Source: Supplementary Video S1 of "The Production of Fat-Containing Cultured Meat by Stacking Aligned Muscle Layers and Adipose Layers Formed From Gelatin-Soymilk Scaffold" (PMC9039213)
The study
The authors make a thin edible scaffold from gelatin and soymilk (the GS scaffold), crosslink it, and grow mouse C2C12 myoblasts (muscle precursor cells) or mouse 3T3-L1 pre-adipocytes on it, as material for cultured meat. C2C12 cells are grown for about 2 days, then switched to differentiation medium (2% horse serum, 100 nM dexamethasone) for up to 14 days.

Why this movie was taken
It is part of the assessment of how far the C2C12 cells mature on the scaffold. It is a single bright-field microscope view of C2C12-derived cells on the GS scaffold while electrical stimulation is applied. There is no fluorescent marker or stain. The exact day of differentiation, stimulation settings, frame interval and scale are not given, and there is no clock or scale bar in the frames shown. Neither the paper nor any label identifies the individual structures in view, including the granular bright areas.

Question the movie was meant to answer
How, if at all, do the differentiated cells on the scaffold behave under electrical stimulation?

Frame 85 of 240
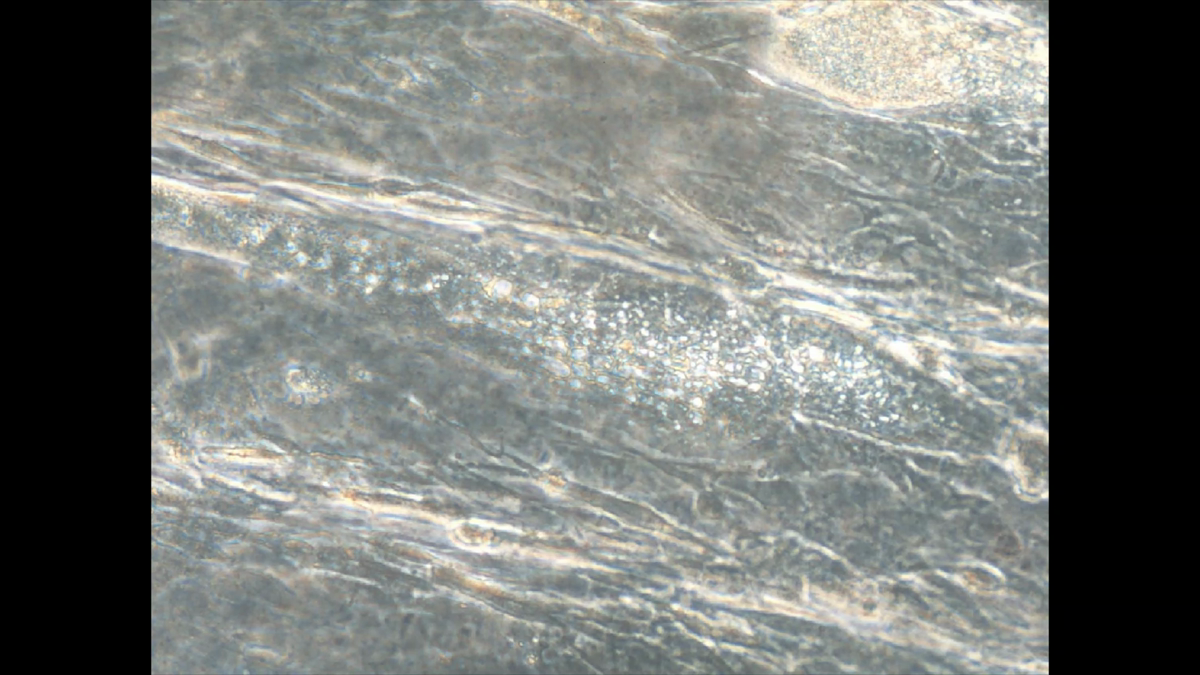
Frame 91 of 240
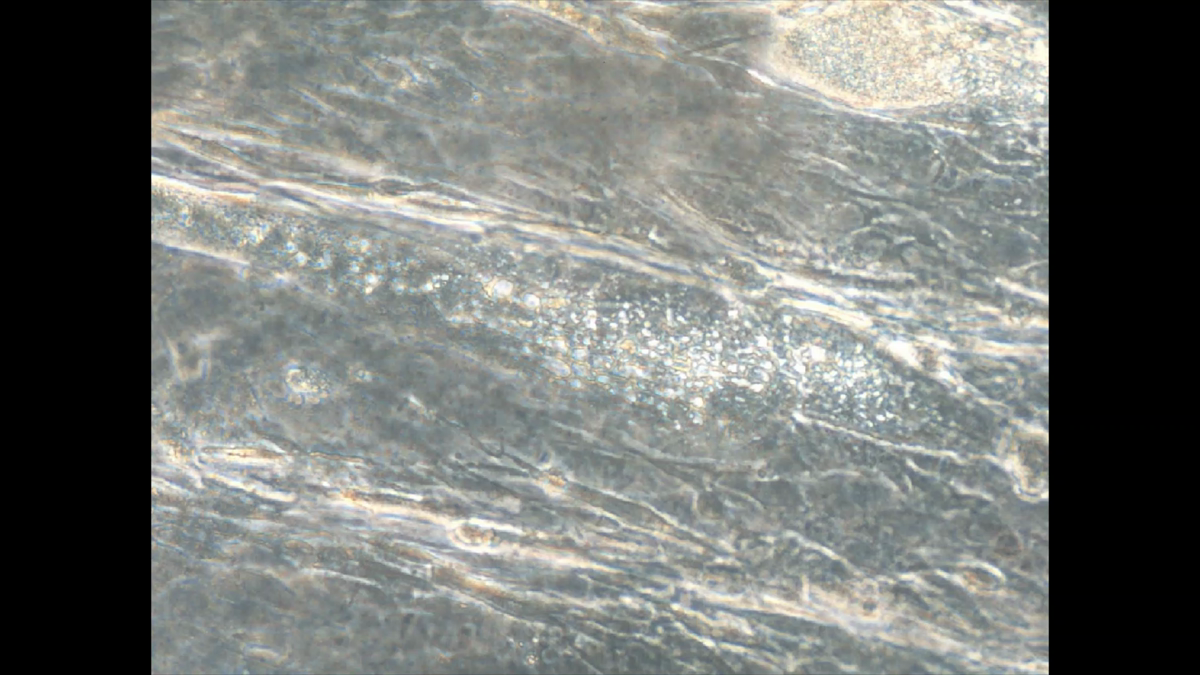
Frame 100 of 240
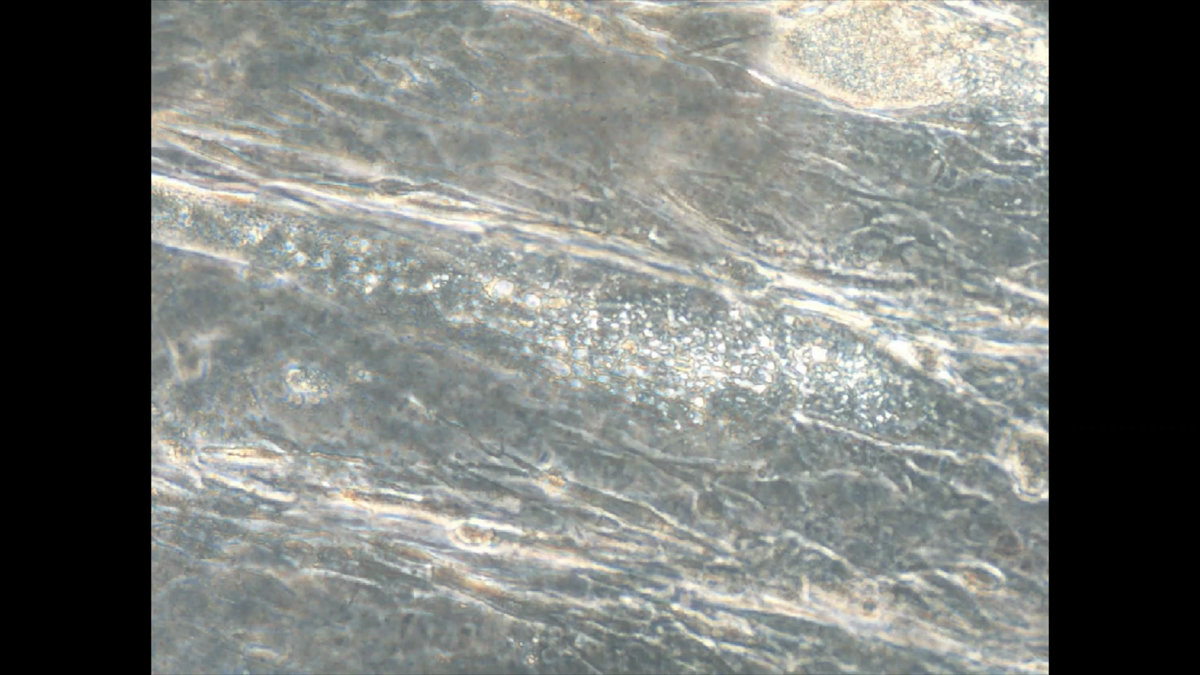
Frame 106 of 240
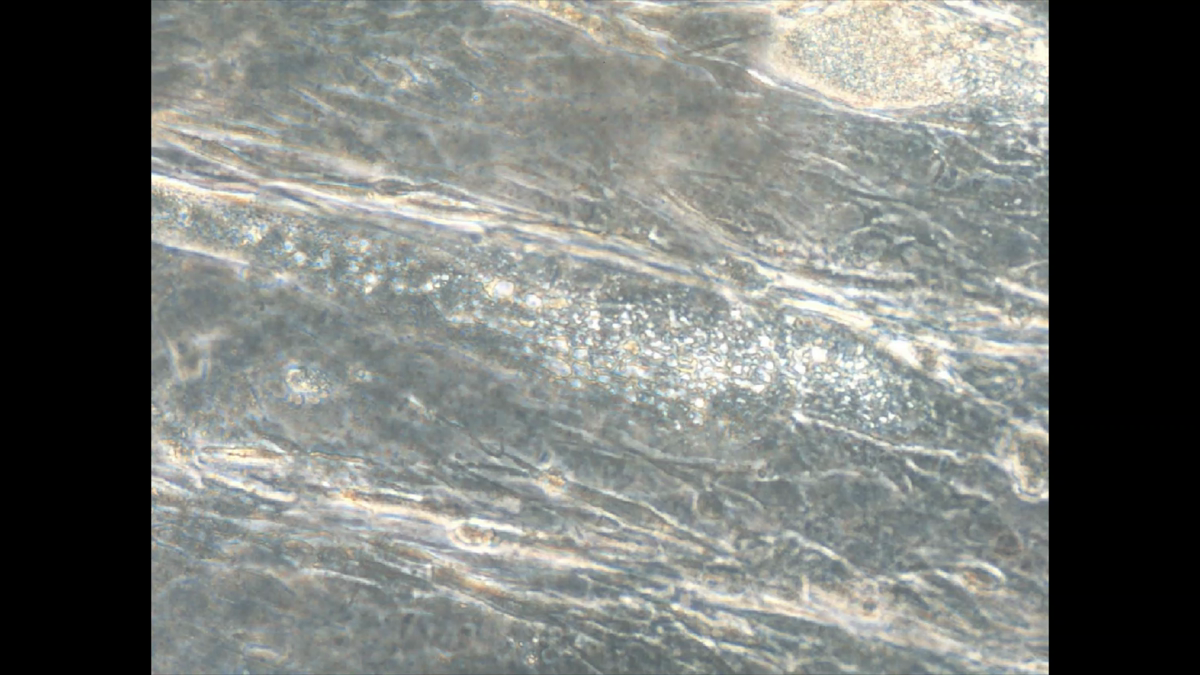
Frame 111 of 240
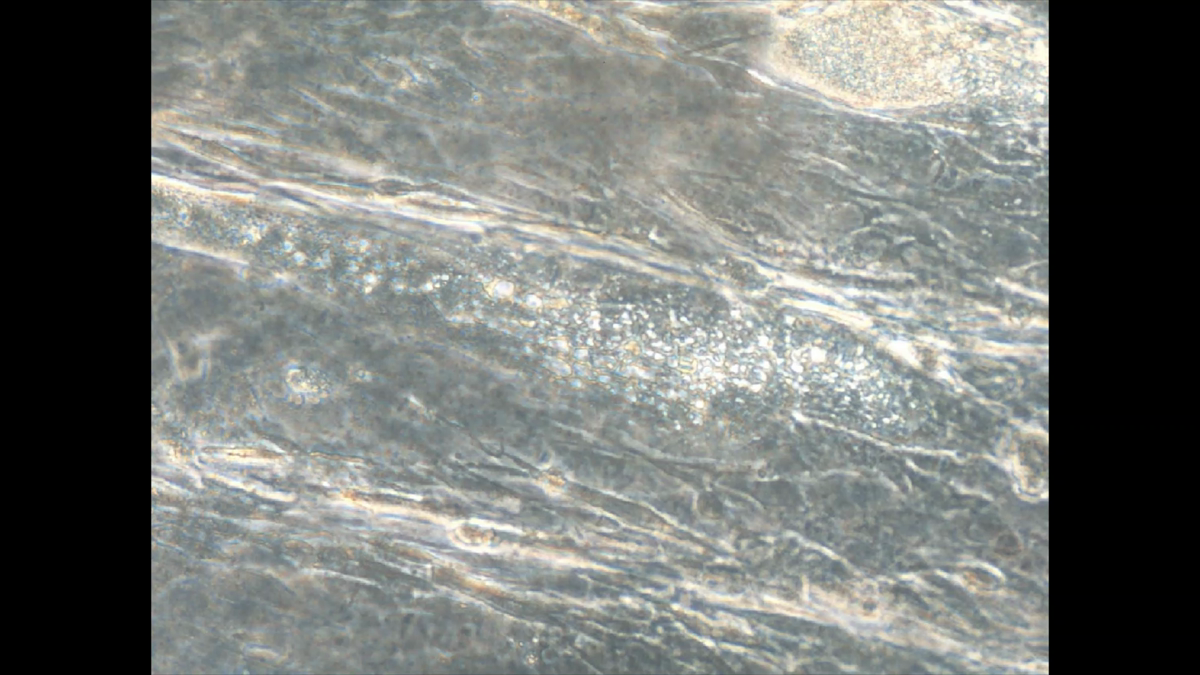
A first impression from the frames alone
Under stimulation the cell contracts as a slow travelling wave, not as a whole-cell twitch. Seen: a narrow zone of about 10-12% local shortening starts in the tapered end and takes about 100 frames to travel along the body. Granules ahead of it are pulled toward it, and granules behind it return. Known: a field pulse that triggers a propagated action potential should activate a whole myotube almost together. Inference: the carrier is more likely regenerative calcium release along the sarcoplasmic reticulum. If so, the movie shows working sarcomeres and calcium handling, but not mature voltage-coupled contraction. The true speed is unknown without a clock and scale, and very fast filming would weaken this reading.

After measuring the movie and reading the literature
Muscle cell squeezes as a slow travelling wave
In the one movie offered as proof that lab-grown muscle contracts under electrical stimulation, one granule-filled body shortens once, in a narrow zone that creeps along it and relaxes behind, instead of twitching all at once.

What could not be tested comes first. There is no calcium signal, voltage signal, pulse record or unstimulated control, and the event is one wave in one granular body in one movie. The mechanism is inferred.

A myotube fired by a pulse should shorten along its length almost together. C2C12 tubes can follow 1 Hz pulses (PMC3534077), and depolarisation raises their calcium throughout in under 25 ms (PMC5593883). This body behaves differently. A zone of 6-13% shortening leaves x~840 near frame 95 and reaches x~420 near frame 179, at about 5.3 px/frame. Of 21 successive steps along the axis, 20 are later, one is tied and none is earlier. Cytoplasm ahead is stretched, the zone thickens as it shortens, and the body re-lengthens behind it. A simultaneous contraction would be described by one time course, as a simulated one was (96%); the real map needs at least three components (38, 28, 20%). Outside the tube, 0 of 165 tiles moved more than a pixel.

The first account needs changes. The wave starts inside the body after a slow local ramp and spreads both ways. A second shortening zone lies at the left, but its timing jumps rather than travelling smoothly, and it may belong to another cell. The main front also changes speed more than twofold.

The active zone is about as long as the body is wide (56-154 against 87-157 px). That comparison needs neither clock nor scale. A twitch carried by an action potential would be active over millimetres, so a conducted action potential is very unlikely to set this front.

Regenerative calcium release is my best explanation, at about 0.6. At an assumed 30 frames/s and 0.2-0.5 micrometres/px the speed is 30-80 micrometres/s, overlapping waves of 15-72 micrometres/s in myotubes expressing a frog receptor (PMC2902508). Against it, calcium released locally in C2C12 did not spread beyond 20 micrometres. A SPOC-like lengthening wave (PMC6597731) remains possible: relaxation is much faster than shortening at the origin, but over 26 positions the asymmetry is split 13 to 9 with 4 equal. A stressed cell is also possible.

It does not follow that the cell lacks voltage coupling; a pulse may even have started the wave. The narrower point stands: this event is not itself evidence of a pulse-following twitch. The paper reports only contraction under stimulation, and no figure I opened plots motion. Travelling calcium waves in myotubes are known, so this is a new case of a known kind.

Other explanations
1. SPOC-type wave (steady partial activation, rapid sarcomere lengthening passed along without calcium change), ~0.17. For: slow shortening then fast re-lengthening at the origin (rise 24-25, fall 4-5 frames at x=820-840); rise slower than fall at 13 of 26 positions. Against: fall slower at 9 of 26, equal at 4; one cycle only; must pass in register across a wide body. PMC6597731.
2. Injury, overload or clot-like contraction in a stressed, granule-laden cell, ~0.1. For: granularity, 0 of 165 outside tiles moving. Against: near-full recovery. Overload may also be the trigger for the leading explanation.
3. Simultaneous calcium rise, delays only from mechanics, ~0.06. Against: strain map not separable. A spatially varied activation with locally different kinetics is not fully excluded.
4. Action potential with whole-cell twitch, ~0.03. Against: zone-length argument; depolarised C2C12 show whole-cell calcium in <25 ms.
5. Drift, focus or codec artefact, ~0.01. Against: controls in checks.
Remainder ~0.03: other. Separate open question: whether the left zone is the same cell.

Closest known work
Nearest opened: PMC2902508. Same: waves that start at specific sites and travel inside myotubes, 15-72 micrometres/s. Differs: calcium not contraction; frog beta receptor in 1B5 myotubes; caffeine, not electrical stimulation. What is left as new: only a measured contraction front, starting mid-body and going both ways, in one C2C12-derived body on this scaffold during stimulation.
PMC5593883 (opened): whole-cell calcium rise on depolarisation and no spread of uncaged calcium beyond 20 micrometres; contrasts with this movie. PMC3534077 (opened): C2C12 contracting in step with 1 Hz pulses; the expected behaviour. PMC6597731 (opened): SPOC model, rival mechanism. PMC12143780 (opened): stretch wave ahead of a twitch at 5.35 m/s in frog muscle; similar geometry, far faster. PMC7532212: abstract only. Older closed-access reports of slow waves in muscle cells were not checked; I expect them to exist from general knowledge.

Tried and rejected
Synchronous or pulse-locked twitch: none seen; largest background steps are the 30-frame keyframe jumps. Other contracting cells: 0 of 165 outside tiles above 1 px; the band beside the tube moves <=0.3 px and lies within the excluded margin; a small body at lower left changes slowly, not as a twitch. Window-size effect: none. Simultaneous contraction: rejected by separability. SPOC by rise/fall asymmetry: mixed, 13 for, 9 against, 4 equal of 26. A smooth right-moving wave at the left: not supported, timing jumps. Frame rate and scale: not recovered. Second movie: no live cells.

